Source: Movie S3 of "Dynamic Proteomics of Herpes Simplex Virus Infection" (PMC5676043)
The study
The authors film human H1299 lung carcinoma cell clones, each with a different host protein tagged with YFP at its own chromosomal location, while herpes simplex virus 1 (HSV-1) infects them, and follow individual cells over time.

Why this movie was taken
It follows one clone of the library, in which the nuclear protein SLTM is tagged with YFP (yellow). The virus carries a CFP-type reporter (mTurq2, cyan), used as a marker of gene expression from the viral genome, so a cyan cell is one in which the viral reporter is being expressed. Grey is a transmitted-light image of the cells. The cells' mCherry tracking marker does not appear to be shown. Single field, no panels. In the screen, virus was left on the cells for 30 min at a low dose (MOI 0.5) and washed off, then cells were imaged by epifluorescence every 20 min for 12 h; this file has 60 frames, more than that schedule gives, so its exact interval and duration are unsure. No clock or scale bar.

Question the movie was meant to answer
Does the amount or the location of SLTM-YFP change during HSV-1 infection, and does it differ between cells with and without the viral reporter?

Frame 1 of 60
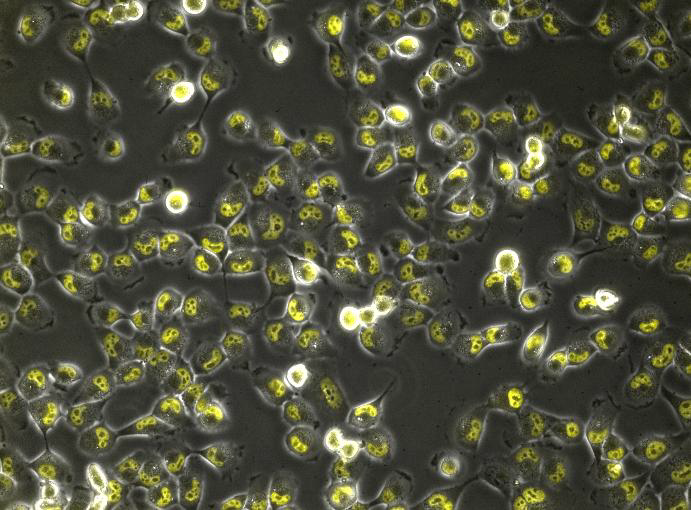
These H1299 lung carcinoma cells all carry YFP on SLTM at its own gene locus, so the signal should follow the natural supply of this protein. SLTM is a relative of the scaffold attachment factors SAFB1 and SAFB2, with a DNA-binding SAP domain and an RNA-recognition motif, and other work links it to restraining transcription. Here it fills the nucleoplasm and avoids rounded pockets that are almost certainly nucleoli, leaving dark holes in the often kidney-shaped nuclei; the cytoplasm is nearly free of it. That is what a protein held on chromatin and nascent RNA would look like.

HSV-1 works in the same compartment. From other work, its capsids dock at nuclear pores and release DNA, host RNA polymerase II transcribes the viral genes, and replication compartments then grow and push host chromatin aside. The test is whether SLTM changes in amount or place as this happens.

For now the population looks uninfected: no cell clearly shows the mTurq2 reporter, although genomes may already be inside some cells. Most cells are spread and touching neighbours, with modest differences in SLTM level. The scattered round, bright cells are probably in mitosis or dying, and their thickness and halo exaggerate their YFP.

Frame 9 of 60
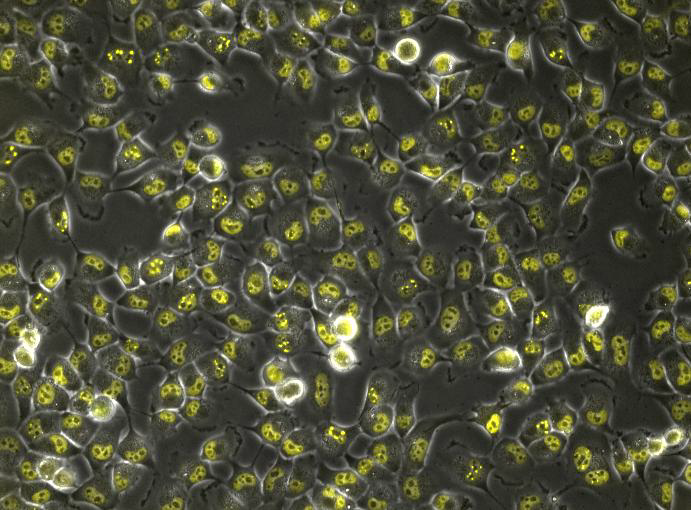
SLTM has begun to leave its diffuse nucleoplasmic state and condense into compact foci in a scattered minority of cells. The first focal nucleus appears about halfway through this interval, near frame 5, and by now roughly 20 of about 220 nuclei, a little under a tenth, are speckled. They hold several bright dots and little signal between them, while their neighbours keep the even pattern with nucleolar holes. That suggests existing protein is being regathered rather than newly made.

This mosaic, staggered onset fits low-dose infection, where only some cells receive productive genomes. One cell already links the foci to the virus: SLTM looks focal in it near frame 6 while it is flat, and from about frame 8 it is rounded and faintly mTurq2-positive. The other speckled cells show no clear reporter, so their infection is inferred; if it is right, SLTM moves before viral expression becomes detectable. The foci could be nuclear splicing speckles, whose components HSV-1 is known to redistribute [PMC8531360], or stress bodies like those that gather SAFB after heat shock [PMC9958909]. Only a second marker could separate these from early replication compartments.

Meanwhile, some rounded cells have become paired daughters and spread, supporting mitosis, and the layer has filled in.

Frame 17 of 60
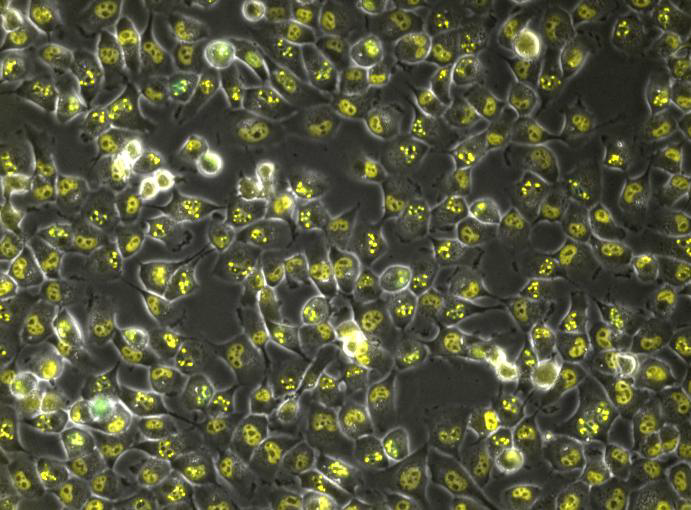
SLTM condensation sweeps through the susceptible cells in one wave, and the viral reporter is now detectable in many of the condensed cells, which strengthens the link to infection. Speckled nuclei rise from under a tenth to about 30% of the layer, with most of the rise between frames 9 and 12 and little after that. If the dose was truly 0.5, about 40% of cells would receive virus in the first round, so this needs no spread between cells.

Several flat cells had clear SLTM foci roughly three to six frames before mTurq2 became faintly visible in them, so relocalization precedes detectable reporter. By now nearly half of the speckled nuclei show some mTurq2; many others still show none, probably because the fluorescent protein must accumulate and mature.

Once formed, the foci persist and the nucleoplasm between them stays depleted, unlike a brief fluctuation. Speckled nuclei carry about nine-tenths of the total YFP of diffuse nuclei in the same frame, so the change looks like redistribution rather than extra SLTM. Unspeckled neighbours keep their nucleolar holes, arguing against a culture-wide stress.

A few reporter-positive cells are round; one stays round without dividing, suggesting cytopathic rounding, while other rounded cells form pairs.

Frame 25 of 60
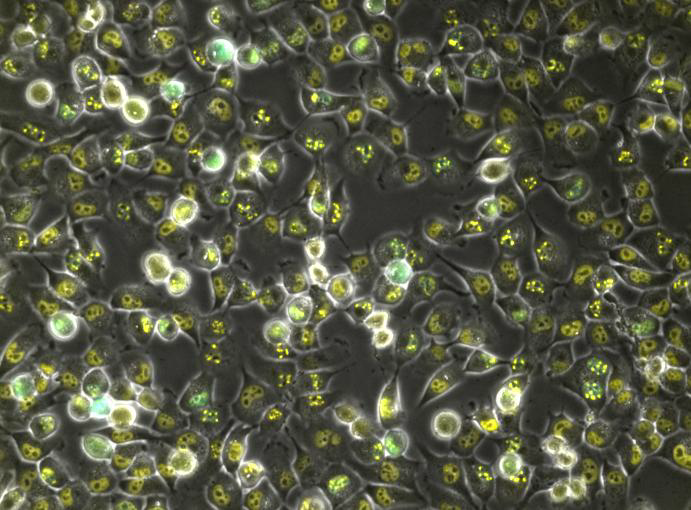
The infected cells are now moving from nuclear reorganization into strong viral expression. mTurq2 is brighter, and the number of distinct reporter-positive cells more than doubles, while the share of nuclei with crisp SLTM foci passes its peak of about 30% near frame 20 and falls to between a fifth and a quarter. That is expected if most first-round infections began together and the reporter is catching up, while the earliest infected cells round up and lose visible foci. It supports SLTM relocalizing first.

In several flat cells mTurq2 fills the nucleus between the SLTM foci, so the protein stays gathered while viral expression proceeds. The reporter may be nuclear-targeted, so this pattern need not outline replication compartments. The match is imperfect: some reporter-bright cells, mostly rounded, show blurred rather than crisp SLTM, perhaps because rounding hides the foci or because they loosen late.

More reporter-positive cells round up and stay round, consistent with cytopathic loss of adhesion. Meanwhile a cell with diffuse SLTM rounds and splits in two, so apparently uninfected neighbours still cycle. YFP also looks dimmer in unspeckled nuclei, so bleaching or display scaling is likelier than virus-driven loss of SLTM.

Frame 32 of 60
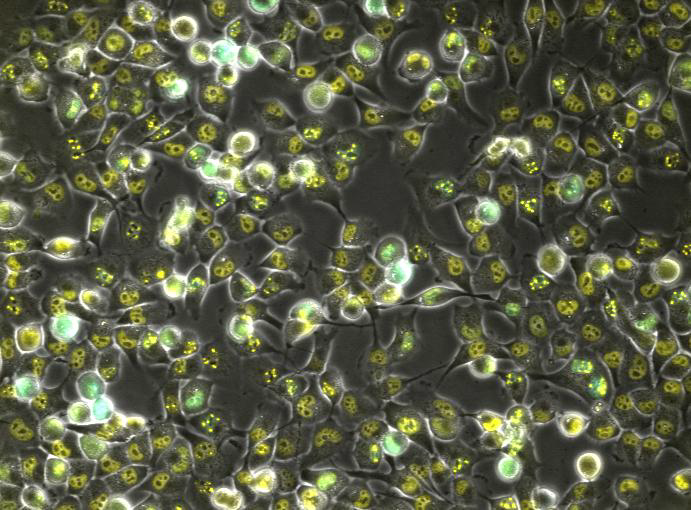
The infection is now deepening in cells already committed to it rather than spreading quickly. mTurq2 brightens in several flat nuclei whose SLTM foci were already present, filling the space between them. The share of nuclei with crisp foci keeps falling, to roughly 15%, as reporter-positive cells round up and dividing unspeckled cells add to the layer. Other nuclei keep crisp foci throughout with little or no reporter, so either their viral expression lags or SLTM condensation needs less viral activity than detectable mTurq2.

SLTM's arrangement is probably still changing late in infection. In a large, strongly positive cell with two nuclei, the scattered dots give way to fewer, coarser masses at the edge of mTurq2-filled nuclear areas. Foci may be merging or being pushed aside by replication compartments, but neither can be confirmed without a viral DNA marker. Another cell, apparently speckled and faintly positive earlier, rounds up and stays round with blurred SLTM, linking that blur to rounding, though thickness could simply hide the foci.

Cells with diffuse SLTM keep their nucleolar holes, and one rounded cell resolves into a pair, so division continues alongside infection.

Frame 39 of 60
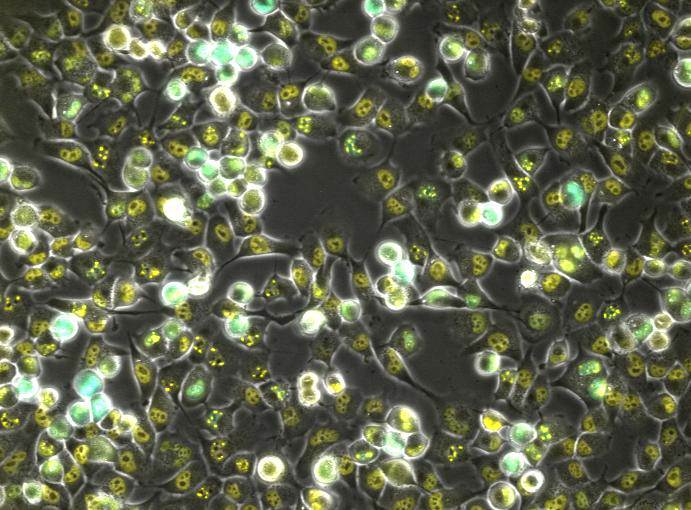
The infection is moving further into cytopathic change, and some infected cells are now dying or fusing. One flat cell with SLTM foci and mTurq2 retracts, rounds beside a brighter reporter-positive cell, loses visible foci, then blebs and shrinks by the end. This supports the order foci, then reporter, then rounding, though it remains unclear whether the foci disperse or are only blurred by thickness. A second, already rounded cell had been gaining mTurq2 before it blebs violently and collapses into a compact refractile body, so it too probably dies infected; its brightness does not show more SLTM.

Near frame 36 a rounded reporter-positive cell flattens back into one outline with a neighbour whose nucleus had nucleolar holes, and by frame 38 a third nucleus lies inside the same boundary. This is most likely virus-driven cell fusion. In other work HSV-1 envelope glycoproteins drive such fusion, although clinical isolates rarely form syncytia [PMC13556964].

Rounded cells pack into clusters and gaps widen, probably as infected cells lose adhesion. Many infected flat cells nonetheless keep crisp foci, so SLTM condensation is a durable state rather than an immediate prelude to death, although the speckled share has drifted down to between a tenth and a seventh. Cells with diffuse SLTM still show nucleolar holes, and rounded ones split into pairs, so division continues locally.

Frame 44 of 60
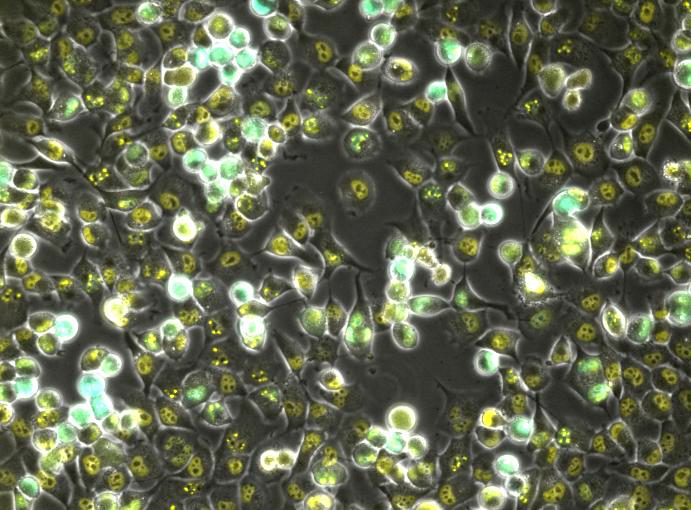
Infected cells are now merging with their neighbours as well as rounding. The fused cell near a strongly mTurq2-positive one gains a fourth nucleus by frame 41; its nuclei draw together, lose their nucleolar holes and brighten. Beside the gap, a rounded positive cell disappears into a flat outline between frames 39 and 40, leaving an mTurq2-filled nucleus next to two reporter-poor nuclei. By frame 44 all three carry mTurq2 inside one spindle-shaped body. Viral reporter can thus reach a neighbour's nucleus through shared cytoplasm, probably without a new infection from outside. Overlapping cells are the alternative, but the single outline and converging nuclei favour fusion. The coarse SLTM masses there may partly be whole nuclei crowding, so they are poor evidence for merging foci.

The strongly positive cell itself retracts and rounds, and a rounded reporter-positive cell in the central stack blebs at its edge, consistent with late cytopathic damage. One speckled cell without obvious mTurq2 also rounds; its SLTM clumps while it is still partly flat, then blurs, although mitotic entry could look similar.

Reporter-negative rounded cells still split into pairs, even touching the infected cluster, and a cell with intact nucleolar holes detaches and crawls into the gap, so diffuse SLTM still accompanies motility. The speckled share shows no second wave.

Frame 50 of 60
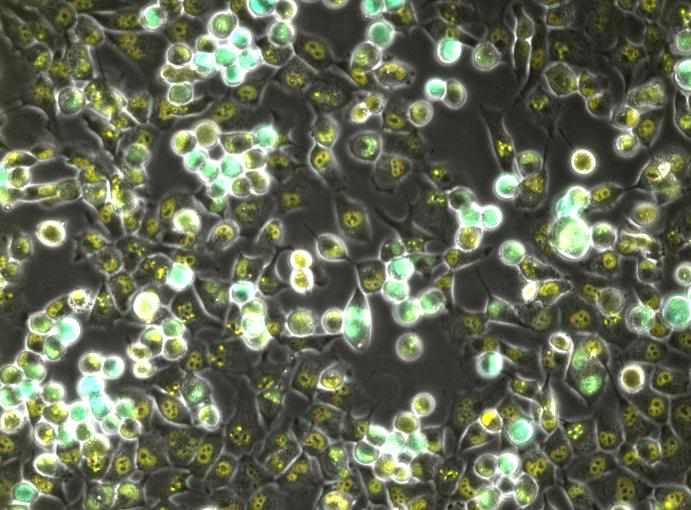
The infected cells are losing their hold on the dish while uninfected-looking neighbours keep cycling. The multinucleate cell beside the bright neighbour now rounds up fully into a giant ball, and mTurq2 becomes stronger across it as its crowded nuclei blur together, so fusion ends in the same loss of adhesion as single-cell infection. Most spindle-shaped positive cells beside the gap also shorten into balls; the three-nucleus fused cell keeps its tapered shape while mTurq2 brightens in all its nuclei, so strong reporter expression does not fix the moment of detachment.

Several speckled flat cells bunch together and thicken while their foci stay visible, so early retraction alone does not disperse SLTM. One granular cell blebs and shrinks beside speckled neighbours, but its own infection history is unclear.

In contrast, a cell with nucleolar holes rounds, splits within about two frames and respreads with SLTM back in both daughter nuclei; others also form pairs. Reversible rounding thus marks mitosis and persistent rounding, probably, infection. Crisp foci are now confined to about a tenth of nuclei or fewer, with no rise that would mark a second round.

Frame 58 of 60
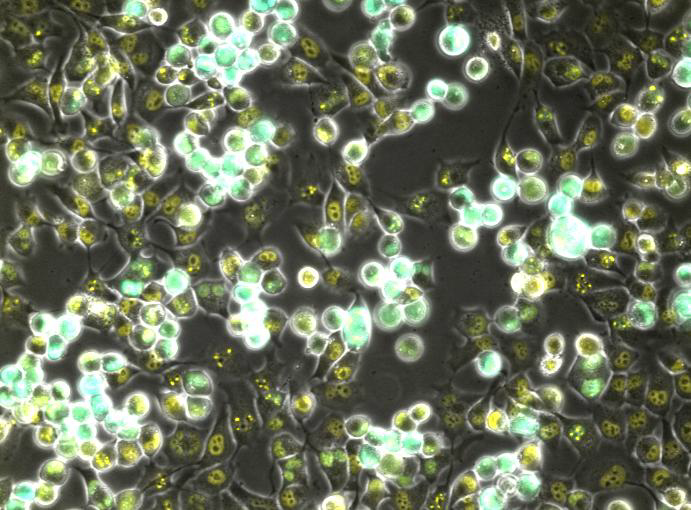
The infected cells are completing the shift from a spread to a rounded state while mTurq2 keeps accumulating, so the positive clusters look brighter and more tightly packed. Long, narrow cells beside one cluster shorten into balls. Near frame 57 a rounded, very bright cell opens onto a flat neighbour that had SLTM foci and little reporter; within a frame or two that nucleus gains mTurq2 and both nuclei share one outline, probably another fusion. One dim, rounded cell disappears from another cluster, by detaching or by fusing, and the gaps widen.

Scattered flat cells still hold crisp SLTM foci. In a reporter-positive cell with two nuclei, which contracts into a barrel, mTurq2 fills both nuclei and SLTM is spread without obvious foci, although a flat neighbour in the same focal plane keeps sharp dots. Defocus alone therefore does not explain that loss; late dispersal is likely in this cell, though bright reporter or its own thickness could still mask dots.

Elsewhere a reporter-negative ball splits and its daughters respread with nuclear SLTM. Flat reporter-positive nuclei carry about as much YFP as reporter-negative ones in the same frame, so the movie supports infection-linked relocalization, usually before detectable reporter, without a large change in SLTM amount.

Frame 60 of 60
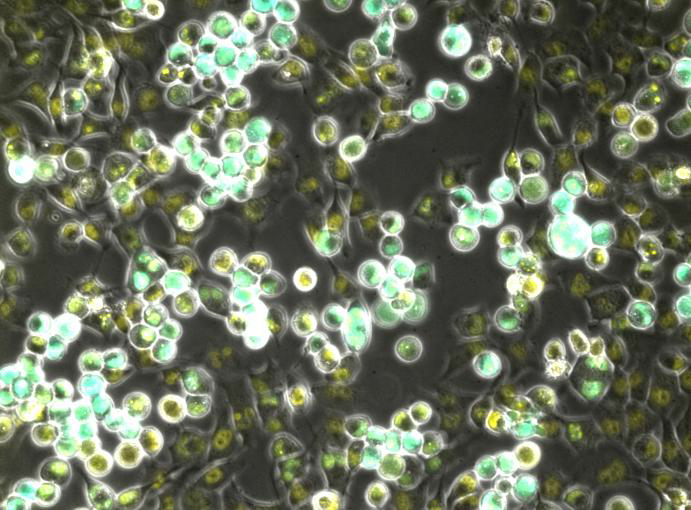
The culture shows no new infection phase; its rounded cells persist while apparently uninfected cells keep cycling. SLTM foci and nucleolar holes fade together across flat cells in both infected- and uninfected-looking nuclei, while many rounded cells stay sharp. That shared blur fits an upward focus shift, and a similar blur near frame 55 was gone one frame later, so it should not be read as SLTM dispersing or nucleoli dissolving.

Some thicker or rounded cells still show distinct SLTM clumps, so rounding does not always abolish condensation. The triangular mTurq2-positive body formed by the recent apparent fusion keeps two nuclei, one filled with reporter and one with coarse SLTM still inside, and its outline tightens, consistent with continuing retraction.

A reporter-negative ball resting on the barrel-shaped, two-nucleus positive cell resolves into a pair in the last frame, most likely by division, so mitosis can finish in direct contact with a heavily infected cell. Several other reporter-negative cells newly round up, but the movie ends before showing whether they divide or stay round.

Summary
SLTM is a nuclear protein, probably held on chromatin and nascent RNA. At frame 1 it fills the nucleoplasm around dark nucleolar holes, and no cell is clearly reporter-positive. From about frame 5, SLTM in scattered cells condenses into bright foci with depleted nucleoplasm between them. Under a tenth of nuclei are speckled at frame 9 and about 30% by frames 12 to 20. mTurq2, reporting viral gene expression, appears first in one rounded cell near frame 8, then in many cells that already had foci. From frames 25 to 39, mTurq2 strengthens and fills nuclei between foci, while the share with crisp foci falls to about 10 to 15% as positive cells round up and unspeckled cells divide. From about frame 36, some infected cells apparently fuse with neighbours into multinucleate bodies that gain mTurq2; at least one becomes a giant ball. Others bleb and die, and gaps widen. Reporter-negative cells with diffuse SLTM keep dividing and respreading. At frame 60 a shared focus shift blurs flat nuclei. The frame interval is uncertain, so frame numbers are safer than hours.

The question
Largely. Location clearly changes: SLTM goes from diffuse at frame 1 to focal in about 30% of nuclei at frame 17, close to the 40% expected to be infected at MOI 0.5. Flat reporter-positive cells often have foci, whereas cells with nucleolar holes mostly lack mTurq2. The match is incomplete: some speckled cells show no reporter, probably because it lags, and some bright cells show blurred SLTM or no obvious foci. The virus is therefore the likely cause, but no mock-infected culture is shown. Amount shows no large change: in the same frame, newly speckled nuclei carry about nine-tenths of the YFP of diffuse nuclei, and flat reporter-positive nuclei about 0.9 to 1.0. This is a rough reading from a scaled overlay. Reporter-negative nuclei also dim by about a quarter over the movie, so that dimming is not specific to infected cells.

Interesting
1. SLTM condenses roughly three to six frames before mTurq2 becomes detectable in three followed cells. An early viral protein, perhaps ICP27, or a host stress response could gather it. In a companion movie, YTHDC1, which is known from nuclear speckles [PMC6770463], also turns focal in reporter-positive cells, favouring speckles. The order is fairly sure, the cause a guess. Track single cells in a mock-infected control and stain for SC35, HSF1 and ICP8 to separate splicing speckles, stress bodies and replication compartments.

2. SLTM foci coarsen and then disappear in a two-nucleus positive cell (distinct at frame 25, coarse by 32, spread by 44), while a neighbour keeps crisp dots. Foci could merge, be displaced by replication compartments, or disperse. Confidence is moderate for this cell, low for the population, because rounding and bright reporter can hide foci. Confocal stacks with a viral DNA marker would tell.

3. Infected cells appear to fuse with neighbours (near frames 36, 40 and 57), and mTurq2 soon fills nuclei that lacked it. Fusion would move viral products without free virus, and would confuse single-cell tracking of SLTM. Confidence is moderate, because overlap is hard to exclude. A membrane marker and mixed, differently labelled cells would test it.

4. Some speckled cells stay flat with little or no reporter for long periods. These could be slow or stalled infections, with SLTM more sensitive than mTurq2. Confidence is moderate that they exist, low on why. Fix after imaging, then stain the same cells for ICP4 and viral genomes.

